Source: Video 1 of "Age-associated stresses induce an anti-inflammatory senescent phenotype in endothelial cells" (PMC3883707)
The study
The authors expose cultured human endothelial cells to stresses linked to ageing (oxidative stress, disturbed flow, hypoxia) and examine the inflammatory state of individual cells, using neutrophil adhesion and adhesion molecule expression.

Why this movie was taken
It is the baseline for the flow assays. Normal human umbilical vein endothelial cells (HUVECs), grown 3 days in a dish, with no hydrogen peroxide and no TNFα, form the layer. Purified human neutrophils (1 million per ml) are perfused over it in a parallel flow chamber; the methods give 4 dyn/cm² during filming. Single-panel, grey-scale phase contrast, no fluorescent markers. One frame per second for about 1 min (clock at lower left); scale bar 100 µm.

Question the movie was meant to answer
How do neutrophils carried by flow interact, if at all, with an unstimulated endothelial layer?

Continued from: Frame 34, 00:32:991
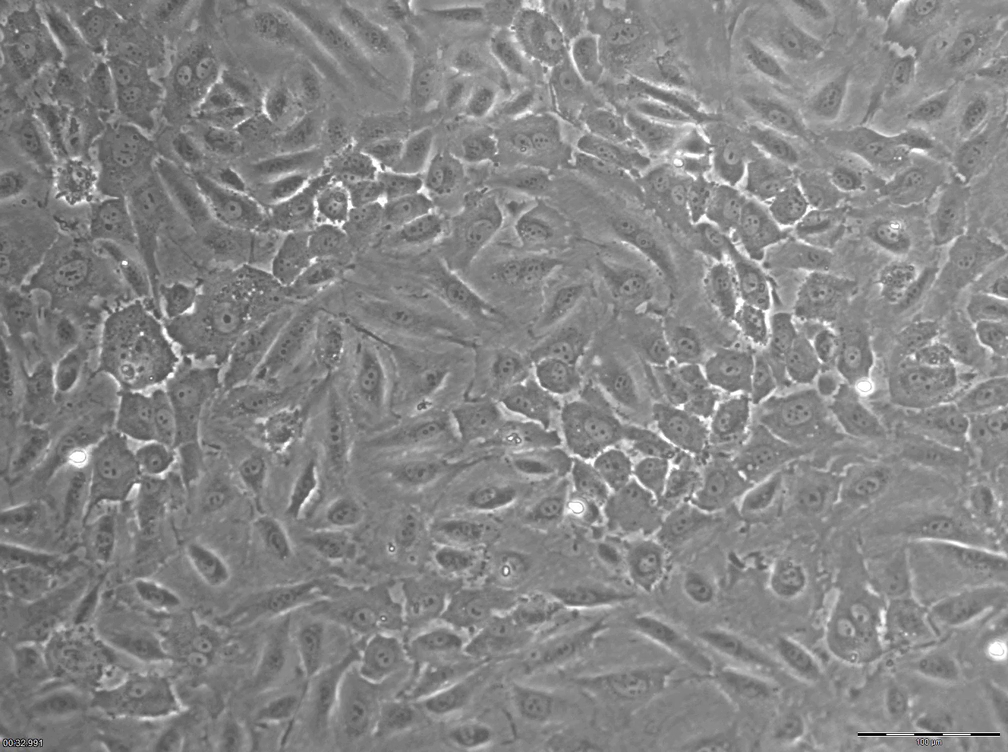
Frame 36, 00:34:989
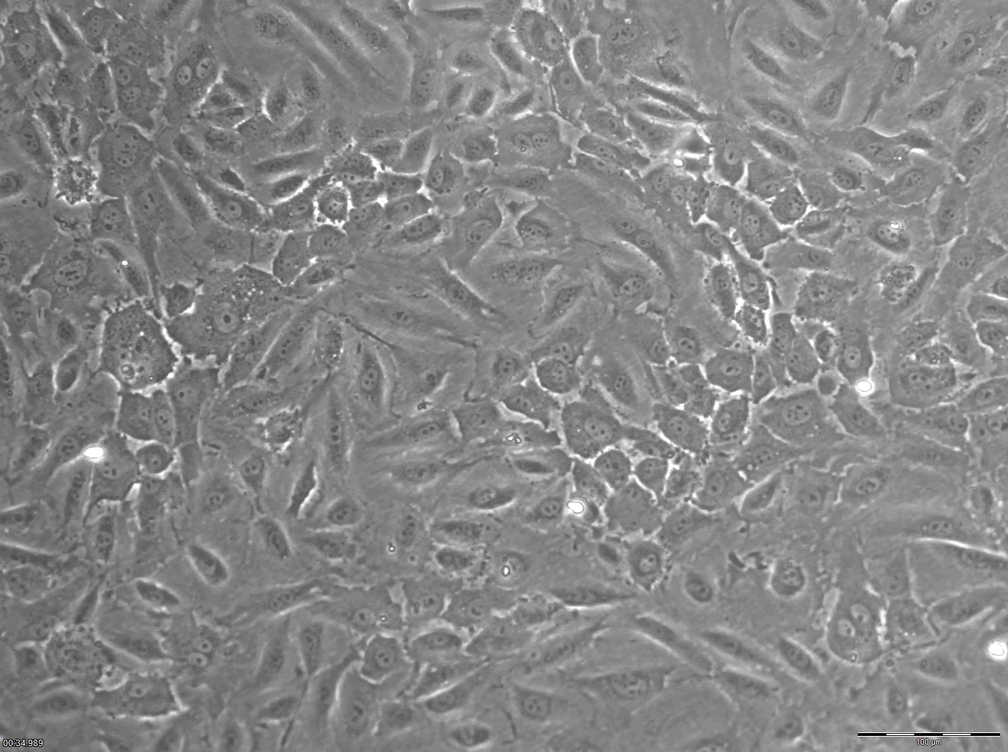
The neutrophil pushes most of its body across the raised cell border, so the junction delayed it only briefly. It creeps about 2–3 µm in the first second, then advances about 9–10 µm in the next, its fastest braked step so far. Its centre now lies over the neighbouring polygonal HUVEC, close to that cell's nucleus, but its upstream edge still overlaps the border. Bonds holding it at the junction probably failed while a few new ones, likely selectin, kept it from being carried off. Because it still overlaps both cells, this does not show that the second cell supports rolling by itself. Drag from flow could have helped push it over the ridge. A free cell also streaks past within about one cell diameter of it in this last second, so a glancing bump is possible, though the height of that cell above the layer is unknown.

The neutrophil looks elongated along its path during the fast step, as it did in the earlier slip, which fits stretching against rear bonds; motion blur could add to this. The bright line trailing behind is the endothelial border, already there before, not a tether.

The other three probable neutrophils hold, no newcomer attaches, and the border shows no gap where the cell crossed.

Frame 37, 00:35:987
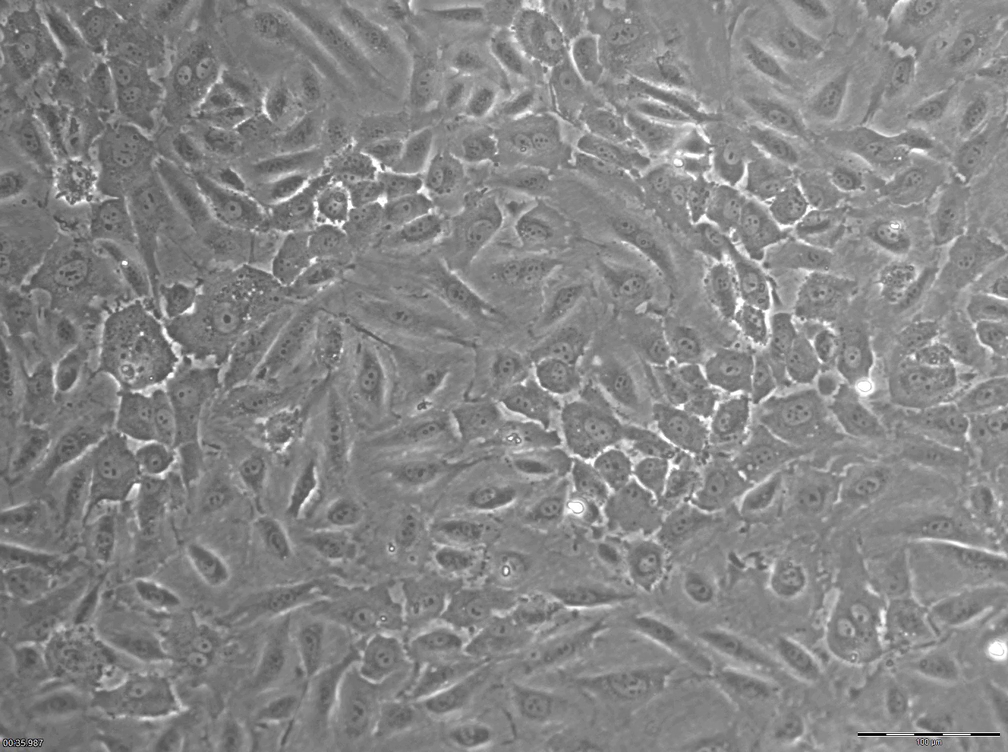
The neutrophil has detached from the unstimulated endothelium and been swept away. Within one second it is gone from the field, leaving no cell anywhere downstream. If it followed its earlier path, it covered more than about 600 µm, against 9–10 µm in the preceding second. That is near the expected speed of a free cell, and free cells still streak over the layer, so it has rejoined the flow. The last bonds, likely selectin, probably failed before new ones formed; the free cell that passed close beside it a second earlier could have helped. After at least 35 s and roughly 50 µm of contact, capture did not mature into stable adhesion, as expected where ligand is sparse.

The HUVEC border and nucleus it covered are now visible and intact, and transmigration normally takes minutes, so passage through the layer is very unlikely.

The other three probable neutrophils hold, so their attachment is firmer.

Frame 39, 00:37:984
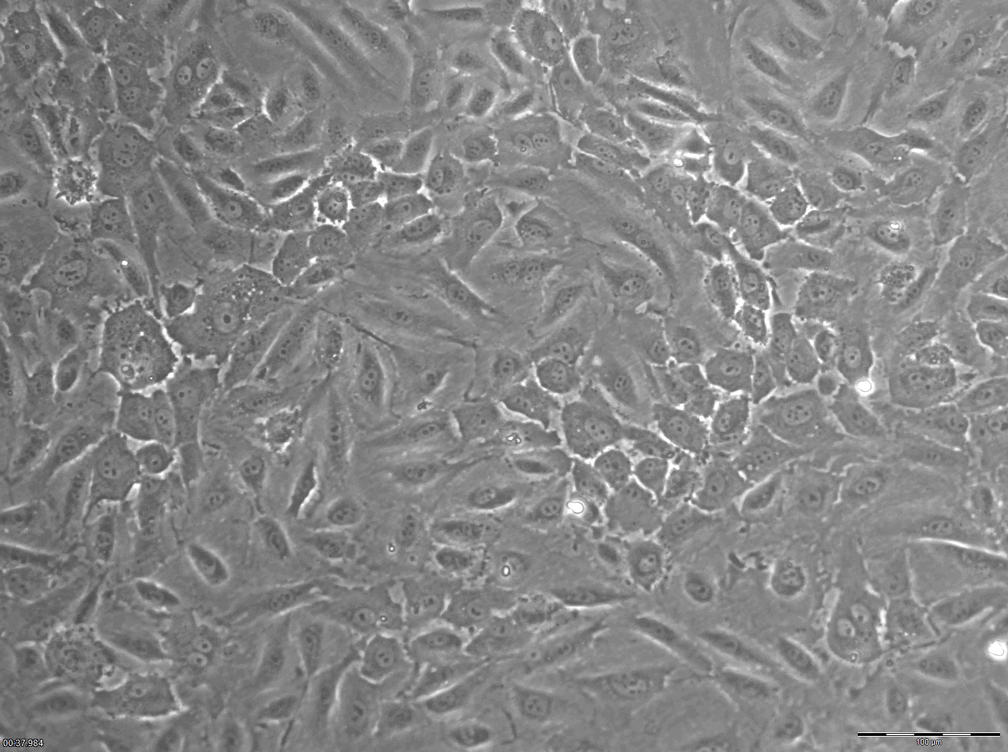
The unstimulated endothelium captures no replacement in the 2 s after the rolling neutrophil was swept away, although several free cells streak over it. The HUVEC nucleus and border it crossed stay exposed and unchanged, with no gap or retraction, so its passage left no visible mark on the junction. Two seconds is too short to estimate a capture rate, but the only rolling contact seen in 38 s has now ended in release, which fits sparse ligand on a resting layer.

The other three probable neutrophils hold their places. One of them, beside a raised HUVEC border, now bears a small blunt lobe on its upstream side, about 2 µm beyond its original edge. Flow would push a passive body the other way, so this is probably active protrusion by a living, motile cell, as expected of a neutrophil. Two of the three sit at or beside raised borders, where ligand, exposed matrix or shelter from flow might help retain them, though so few cells cannot show a preference. None was seen arriving, so they may have settled before filming.

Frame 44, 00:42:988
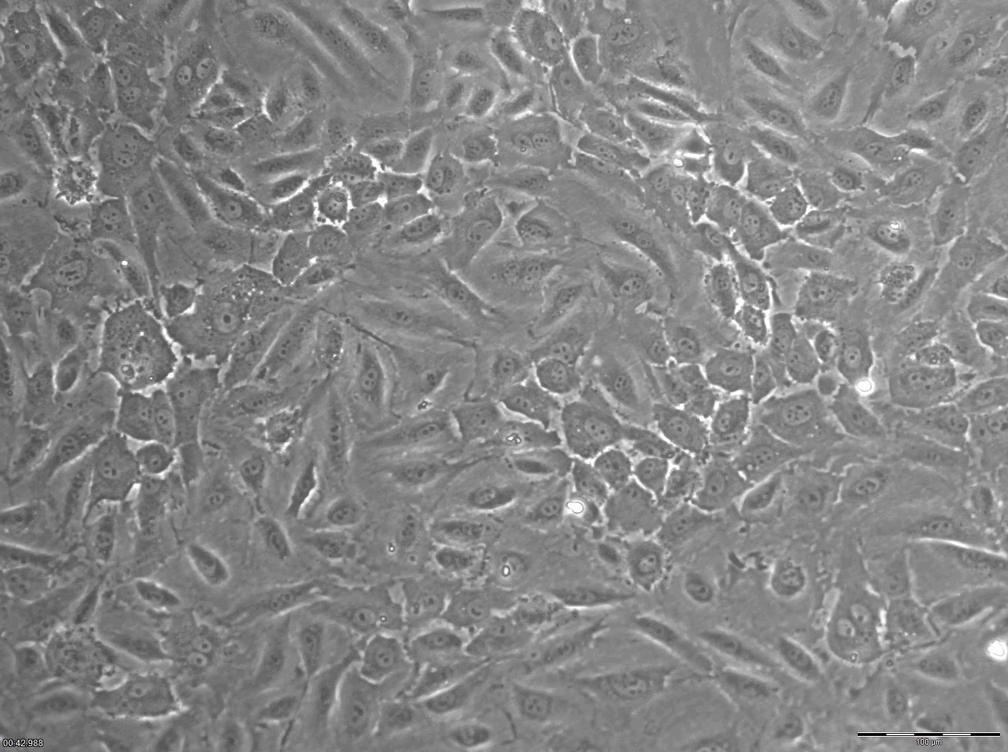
The unstimulated endothelium still captures nothing from the flow. Free cells streak past throughout these 5 s, at least one or two in every second, yet none stops or slows to a roll, and no new cell lies along the earlier path 7 s after the roller's release. A small, irregular refractile clump, roughly 7–10 µm across, lies beside a spindle-shaped HUVEC about 200 µm from the large vacuolated cell. It has been there since the start, and only its outline and brightness change, as if its parts rock or settle. It is probably debris or a platelet clump rather than a neutrophil.

The HUVECs themselves are not quite still. On the border near the roller's path a dark, round spot starts to form, and other borders begin to change in the same way. These could be small blebs or vesicles at the cell edges; no gap opens. The three probable neutrophils hold, and the one with an upstream lobe keeps it.

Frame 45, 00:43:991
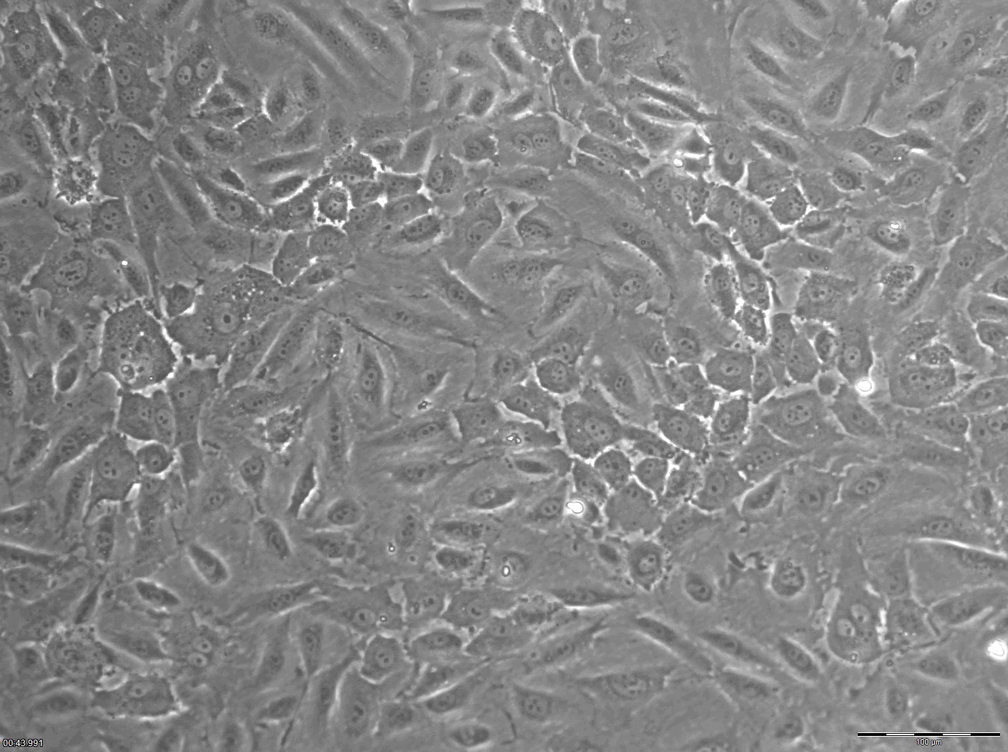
The unstimulated endothelium shows no new adhesive interaction in this second: no neutrophil attaches, rolls or leaves, although several free cells streak across the layer. About 9 s after the roller was swept away, no other has taken its place. Because cells are visibly being delivered, this favours sparse ligand on resting HUVECs over a lull in supply.

The small refractile clump beside the spindle-shaped HUVEC, present since the start, does not slip, so it is probably stuck debris or platelets rather than a caught neutrophil. The dark spot on the border near the roller's path deepens slightly. The three probable neutrophils keep their positions, and one second is too short to judge their slow shape changes.

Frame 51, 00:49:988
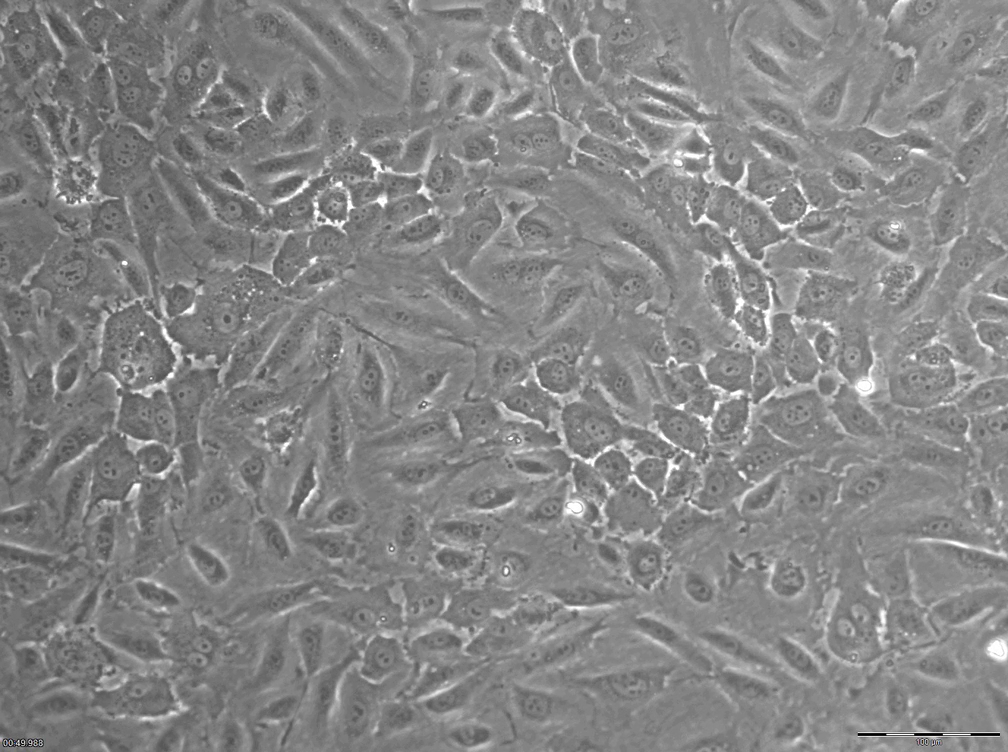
The unstimulated endothelium captures and releases nothing visible over these 6 s, although free cells streak past in every second. About 14 s after the rolling neutrophil was swept away, none has replaced it. Delivery and flow are plainly continuing, so the quiet fits too little selectin to brake passing cells.

The HUVEC borders change in a small way: the dark spot near the roller's path becomes a clear, round body about 3 µm across, and similar ones emerge at several other borders. Their growth over roughly 10 s and their place at cell edges suggest blebs, vesicles or small ruffles, but no gap opens. The small refractile clump remains stuck where it has been from the start.

The three probable neutrophils stay attached after 50 s, but two are not inert: one keeps its upstream lobe and another has lost its smooth oval outline for a more angular one. Neutrophils arrested on inflamed endothelium often flatten and crawl within a minute or so. Here the movement is only 1–2 µm, so any activation is weak or early.

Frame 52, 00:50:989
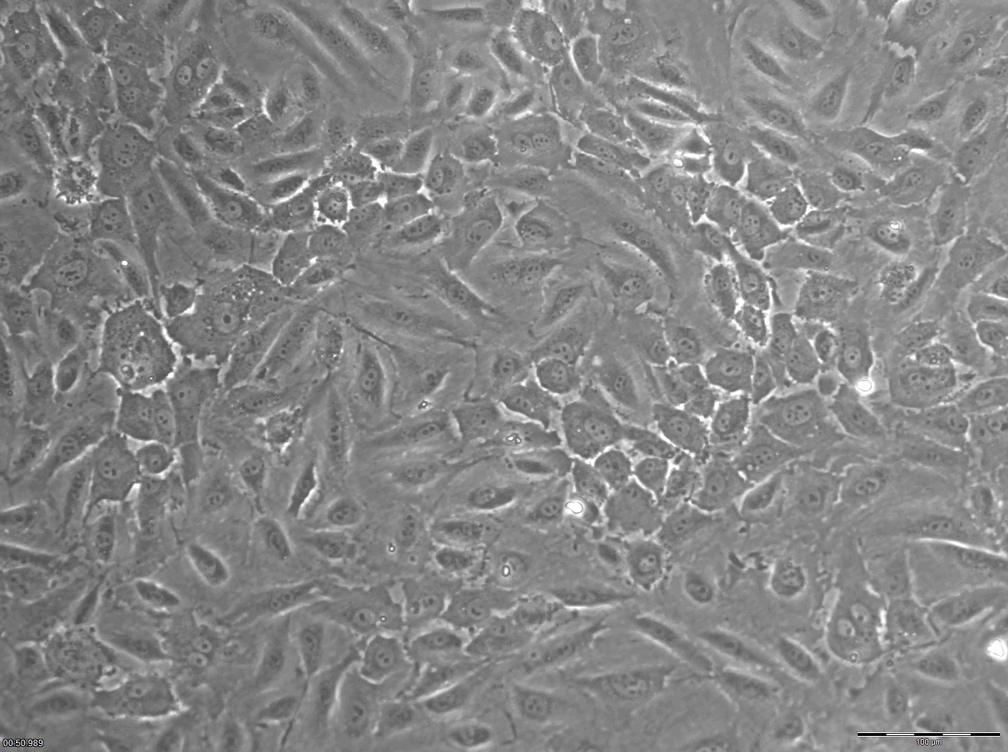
The unstimulated endothelium captures and releases nothing visible in this second, and no gap opens between its cells. About 15 s after the roller was swept away, no neutrophil has replaced it, although several free cells again streak across the layer. That fits too little selectin to brake passing cells.

The three probable neutrophils stay in place, one with its upstream lobe, and the small refractile clump remains stuck beside its spindle-shaped HUVEC. One second adds little beyond showing that delivery continues without capture.

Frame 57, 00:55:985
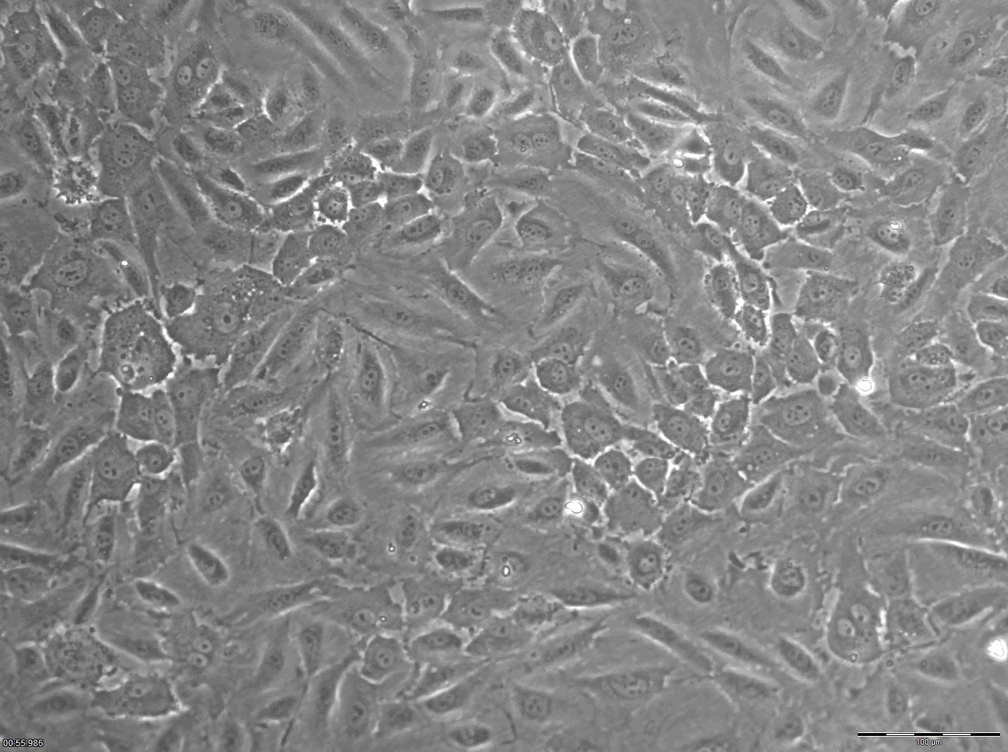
The unstimulated endothelium again captures and releases nothing visible over these 5 s, while free cells streak past in every second. About 20 s after the roller was swept away, no neutrophil has replaced it. Since cells are clearly reaching this layer's near-wall flow or just above it, the lengthening quiet fits too little selectin on resting HUVECs to brake them.

The dark round bodies at the HUVEC borders have largely stopped growing and stay in place, which makes brief flickers unlikely, and no gap opens. The small refractile clump remains stuck, as from the start.

The three probable neutrophils remain attached after 56 s. One still holds its lobe toward the oncoming flow and another stays angular, so they are probably alive and weakly motile, but none flattens or crawls away.

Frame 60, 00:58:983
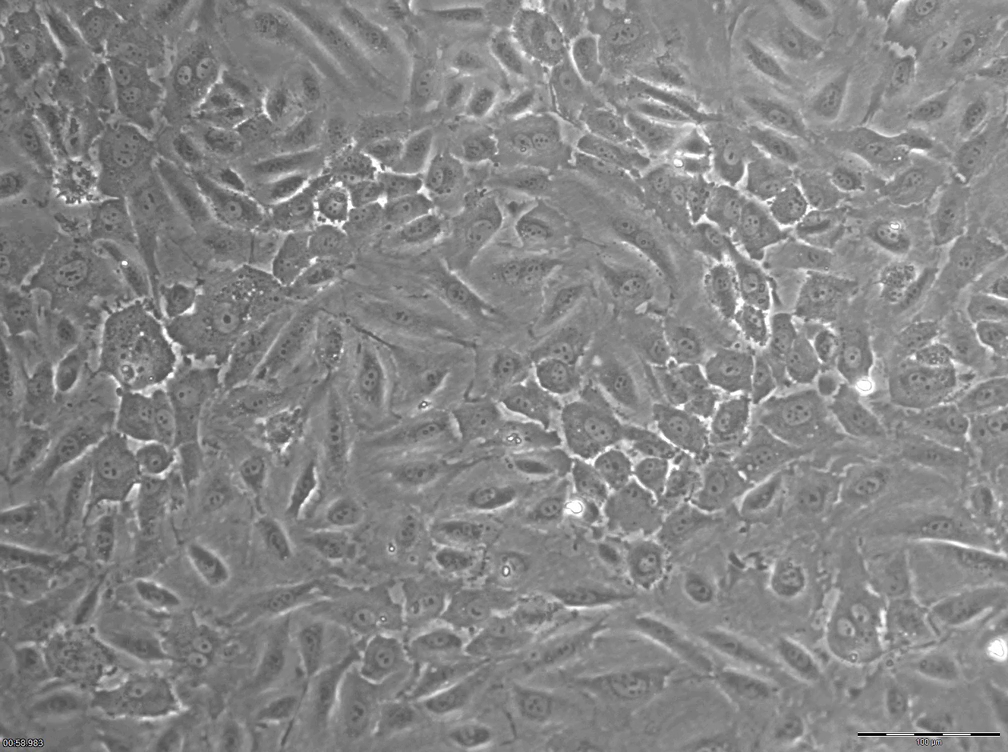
The unstimulated endothelium captures and releases nothing visible over these 3 s, and no gap opens between its cells. No neutrophil has replaced the roller in the 23 s since it was swept away. If flow and neutrophil concentration are as stated, a rough estimate puts hundreds of neutrophils within about one cell diameter of this layer during the minute. The movie supports such a supply: each exposure catches about four long streaks, some 200 over the minute, though their heights above the layer are unknown. Even the roller was already present at the start, so no definite neutrophil capture has been seen. That fits too little selectin on resting HUVECs to brake passing cells, but unknown heights and exposure time still prevent a true capture efficiency.

The three probable neutrophils remain attached after 59 s. Over the minute each has shifted only about 1–2 µm, one by extending a lobe upstream, and none shows full spreading, crawling or migration through the layer.

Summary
Endothelium controls leukocyte capture through selectins, whose short-lived bonds permit rolling, and through integrin ligands that support arrest. Over this untreated HUVEC layer, free cells streaked past in every frame, parallel to one another, and none was seen to stop. One neutrophil, already present at 0 s, rolled about 15 µm in 2 s, slowed sharply, slipped about 1 µm at 7 s and was nearly stationary from about 9 to 22 s. It then crept faster, slipped 5–6 µm at 31 s, met a raised junction at 33 s and vanished downstream by 36 s, after about 50 µm. Sparse selectin bonds probably failed faster than they were replaced, though no molecule was imaged.

Three rounded, probable neutrophils remained attached throughout, shifting 1–2 µm. One put out a small lobe toward the oncoming flow, but none crawled away. Small dark bodies formed at several HUVEC borders, and no gap opened.

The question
The movie largely answers the question. Most neutrophils carried over unstimulated HUVECs do not interact: about four long streaks of free cells per frame, roughly 200 in the minute, gave no definite capture. The only rolling contact was slow, interrupted and reversible. Frames at 0, 19 and 33 s show its progress and near-halt, and the frame at 36 s shows it gone. The roller and all three held cells were present at the start, and by 59 s nothing had replaced the roller. In the companion movie of the same set-up, presumed TNFα-treated, a couple of hundred bright cells lie on one field at any time, so the scarcity here fits the endothelial state, although cell supply was not matched between the movies. One field, unknown streak heights and unknown exposure time prevent a capture efficiency, and nothing here identifies the receptors.

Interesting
1. The roller slowed for roughly 25 s on one endothelial cell, then slipped and left. This could mark a patch of basal selectin, with or without weak integrin binding. A free cell passed within about 9 µm of it in its last visible second, so a bump may have helped release it. Confidence is high for the motion and low for the cause. Faster filming with E-selectin, P-selectin or β2-integrin blockade, then staining the same cell, would test it.

2. Round dark bodies about 3 µm across form at several HUVEC borders, each over roughly 5–10 s. The one near the roller's path grows from a faint notch between about 39 and 50 s; others appear at 13–20 s. They could be blebs, vesicles or small ruffles, possibly from stressed cells. Confidence is high that they are real and low on their identity. VE-cadherin and membrane imaging would distinguish these.

3. One held cell beside a raised border extends a lobe about 2 µm upstream, visible from about 33 s, and another changes from oval to angular. Extension against the flow suggests weak active motility in live neutrophils. Confidence is moderate. Neutrophil labelling, longer filming and integrin blockade would test it.

